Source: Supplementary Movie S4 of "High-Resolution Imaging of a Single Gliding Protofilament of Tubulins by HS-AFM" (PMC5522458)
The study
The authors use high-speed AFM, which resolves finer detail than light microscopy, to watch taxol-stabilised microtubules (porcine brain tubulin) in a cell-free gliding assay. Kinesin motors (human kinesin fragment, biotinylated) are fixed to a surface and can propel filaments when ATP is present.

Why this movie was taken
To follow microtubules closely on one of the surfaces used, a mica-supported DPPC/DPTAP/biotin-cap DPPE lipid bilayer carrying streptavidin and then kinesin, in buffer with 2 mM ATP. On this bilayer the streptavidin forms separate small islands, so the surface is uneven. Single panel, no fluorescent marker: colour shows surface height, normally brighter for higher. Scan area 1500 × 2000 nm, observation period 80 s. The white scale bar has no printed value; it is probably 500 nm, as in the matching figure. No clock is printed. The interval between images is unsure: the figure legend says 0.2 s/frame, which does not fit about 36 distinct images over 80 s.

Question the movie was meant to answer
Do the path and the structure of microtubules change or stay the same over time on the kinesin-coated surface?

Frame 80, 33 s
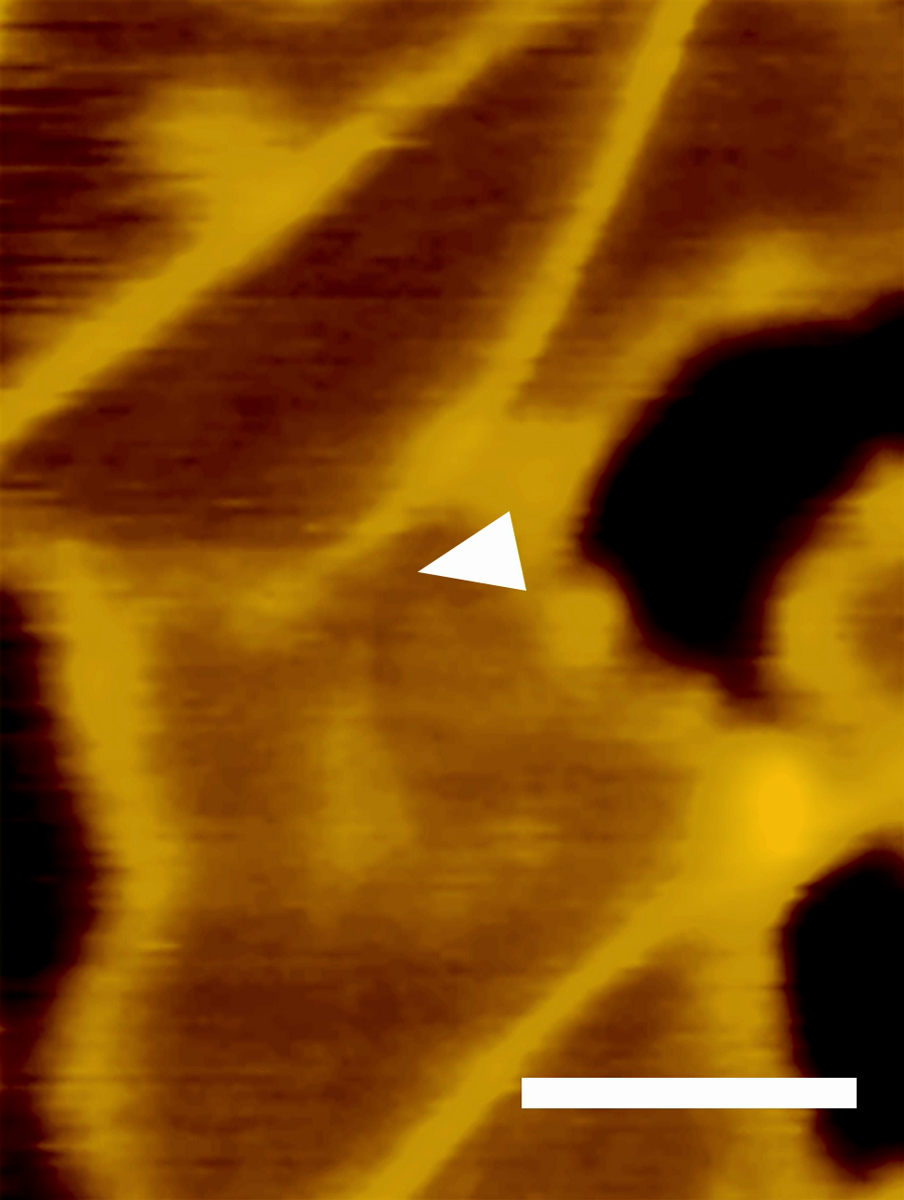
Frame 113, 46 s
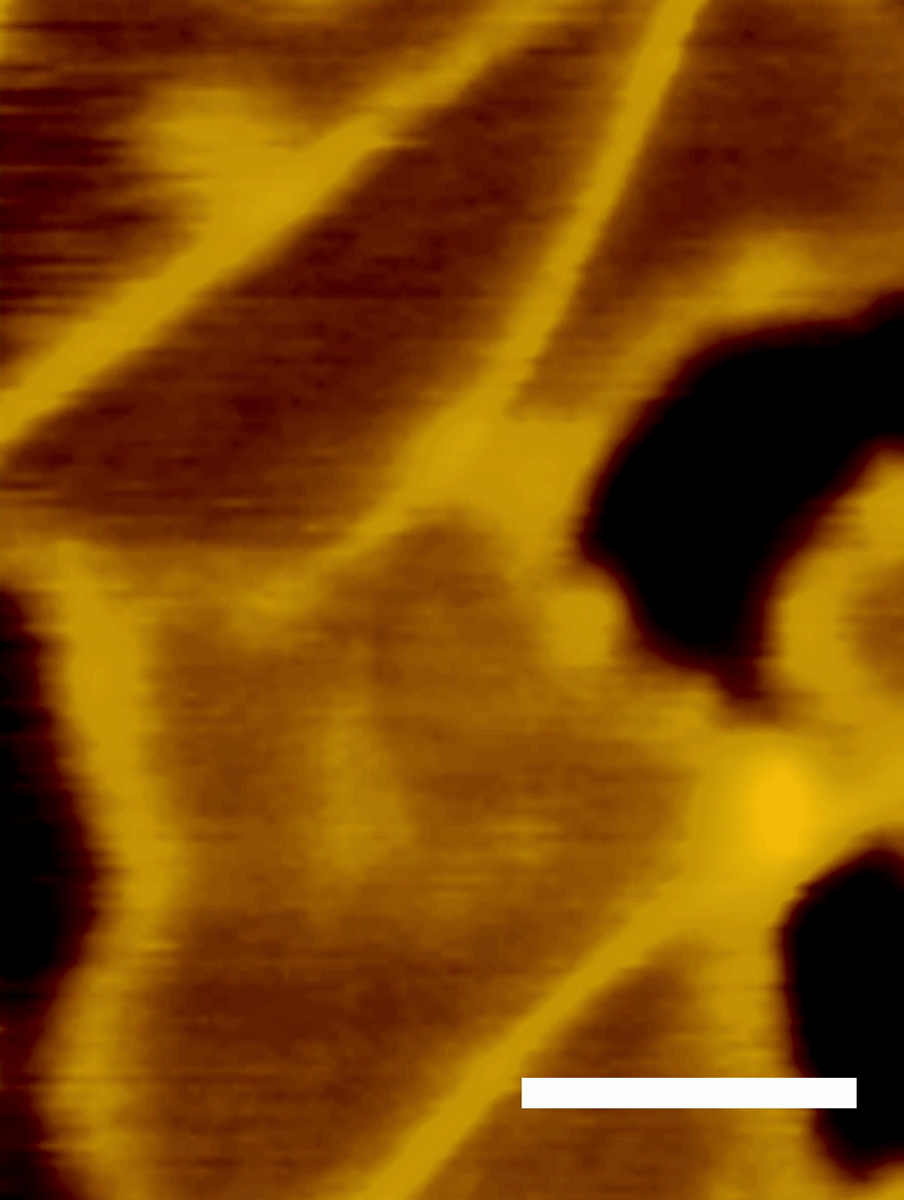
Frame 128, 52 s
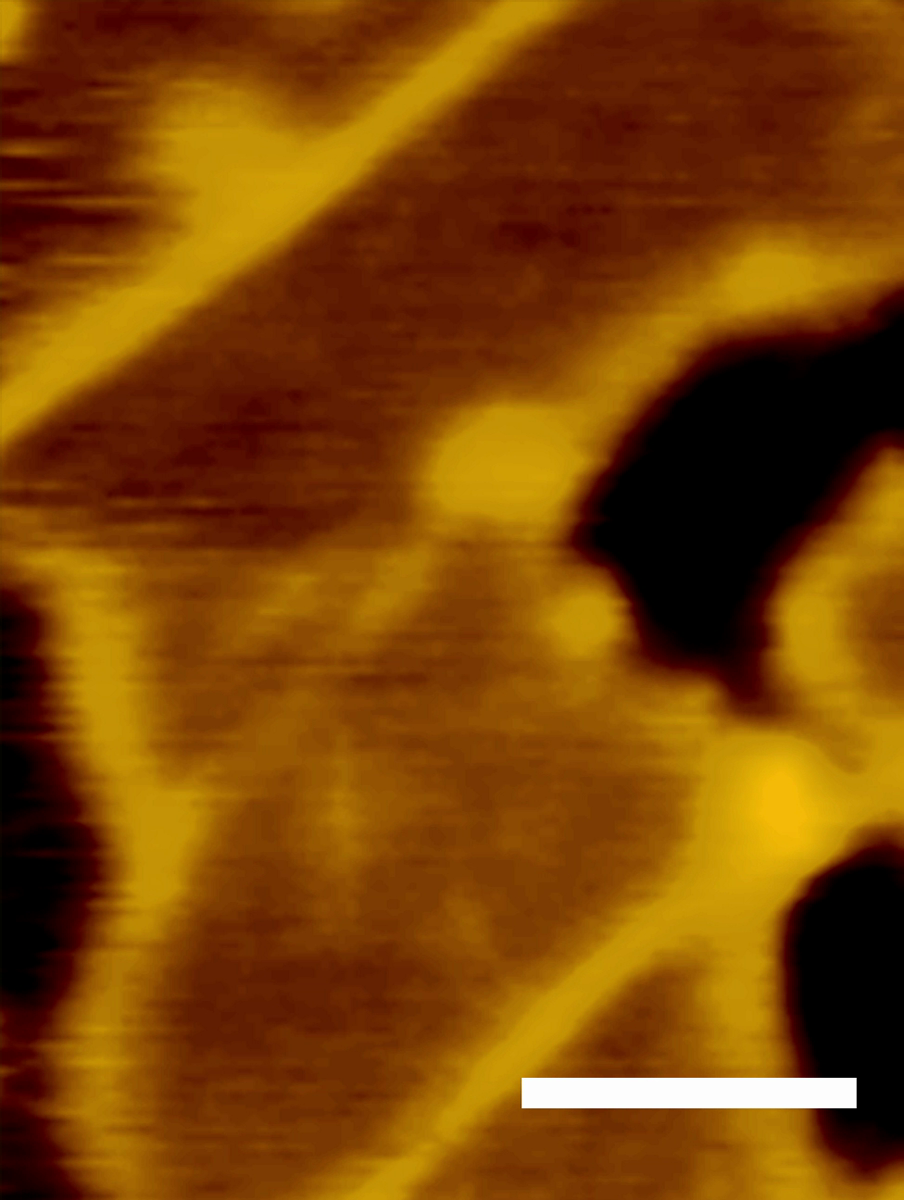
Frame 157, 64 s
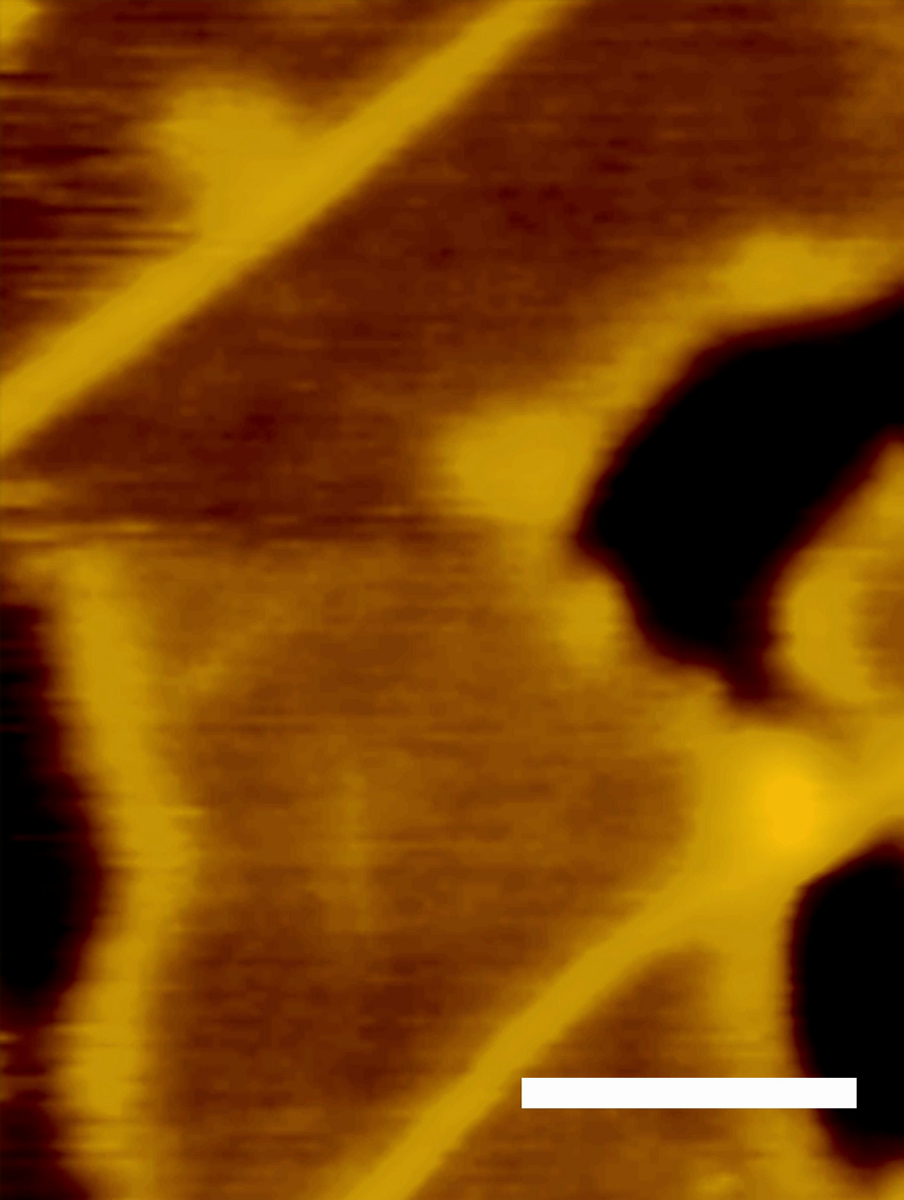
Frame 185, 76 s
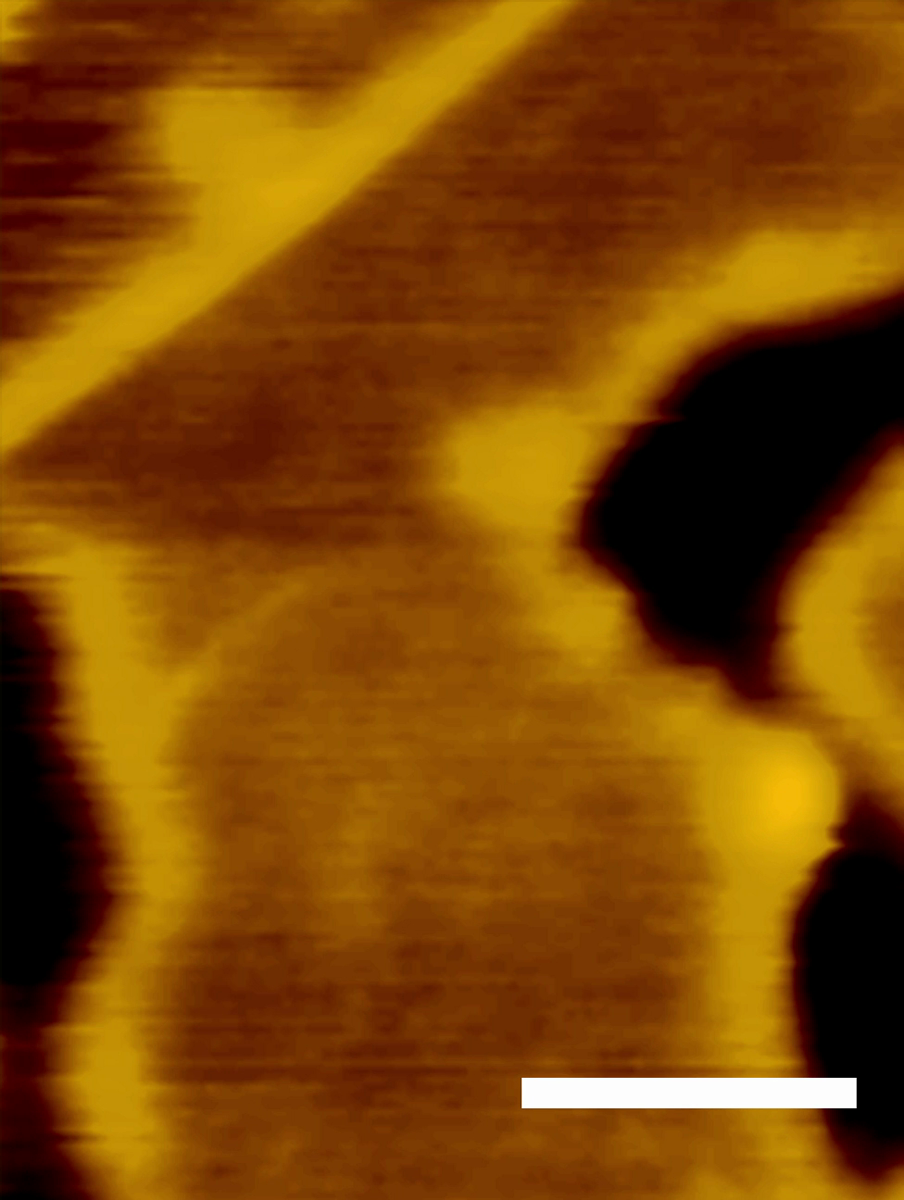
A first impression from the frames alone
Leading end forks: the full-height shaft continues on one line while a low thin strand stays on another. Seen: before and during the held image, the front narrows into a low strand turned toward the left-hand band. In the next new scan (about 50 s) the blunt, full-height shaft end lies on a steeper line, with the low strand still to its left. Known: kinesins can hold or unzip frayed protofilaments, and taxol suppresses ordinary disassembly. Inference: part of the tube wall was torn off the leading end by motors and left behind, so transport changed filament structure directly. This is the clearest structural change in the movie and answers the question it was made for.

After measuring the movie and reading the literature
Microtubule front splits and sheds a thin strand
In the one gliding microtubule whose front can be followed in this movie, the front end forks, a thin strand stays on the surface and the rest moves on along another line, which is the event the authors made the movie to show.

The cause cannot be tested here: no movie lacks ATP, varies tip force or gives raw heights. What can be checked is the fork, and it is real in the one filament followed. A microtubule glides in from the top and its front narrows into a low strand turned toward the left-hand band. In the next scan a blunt end lies on a steeper line with the low strand still beside it. The strand stood about 10-11 nm above local ground on the nominal scale, against 16-18 nm for the upper shaft and about 1 nm (maximum 2.6) on strand-free lines. After the tube had gone the strands stood at 4-8 nm, parts of them no higher than the strand-free maximum.

Two details of the first reading need correcting. Frames 65-117 are one held image. The same recording runs in Movie S1 with a clock, which places the two images at 445 and 450 s. The split took place within about 5 s, and the hold is no evidence of a pause. Also, 'full height' at the blunt end is not secure: it measured 8-9 nm above ground that itself changes level there.

The best explanation is a frayed leading end with one or a few protofilaments held back while the rest was driven past. Movie S5 shows one further case more clearly: the front divides at a bump, a thin piece stays, and the intact tube moves on. In Movie S3 none of three leading ends split visibly, and one turned without a visible strand. So 2 of 5 leading ends split, both in movies chosen to show it. The early heights exceed the paper's values for single protofilaments, 2.35 and 4.1 nm, so a small bundle is as likely. Tip damage remains possible in this movie, because a neighbouring filament vanished with streaks just before. Residue from that filament is a weaker rival, since the strand is oblique and joined to the front.

None of this is new. The movie's caption calls it splitting of protofilaments from a gliding microtubule with change of direction. The text and Figure 4 give the same event and mechanism from the same recording. PMC5175155 had already described motors unzipping frayed leading ends into protofilament bundles. The residue is small: the figure labels a different low streak, the clearest fork image is not a panel, and two low strands outlast the tube. The first reader saw correctly, and the authors had reported it.

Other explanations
1. Tip-induced damage (about 0.2 as a contributor). For: a horizontal filament vanishes between frames 56 and 66 with streaks along its row, and the gliding tube is gone by 128. Against: the S5 fork develops over many scans with the tube intact. Not testable without a change of tip force.
2. Residue of the vanished horizontal filament (about 0.1). For: a faint band lies on that filament's row and overlaps the upper left strand. Against: the strand is oblique and continuous with the incoming front.
3. Streptavidin or kinesin ground relief (below 0.05). Against: weak at frame 61, and it fades later.
4. One tube shifting during a single scan (below 0.05). Against: both branches share scan rows in frame 118, and two strands persist at 128-134.

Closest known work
PMC5522458 (source; passages read, all four main figures viewed): same event, same recording, same interpretation; it labels a different low streak as the protofilament. 
PMC5175155 (opened): fluorescence of taxol microtubules on surface-bound kinesin-1; frayed leading ends are unzipped by motors into protofilament bundles that break off. Same proposed mechanism, with motor-density tests; its fragments are about half the tube and curl, here they are low and nearly straight.
PMC9719553 (abstract only): breaking follows pinning of the leading tip and strong bending; not described there as leading-end splitting.
Nothing of substance is left as new.

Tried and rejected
A first matching of S4 to S1 failed because the template ran off the field; an interior template succeeded. S5 strand heights could not be calibrated because the display saturates on the shaft and the bump dominates the box. The idea that the advanced line at frame 124 is a half-height tube was dropped because ground level changes there.

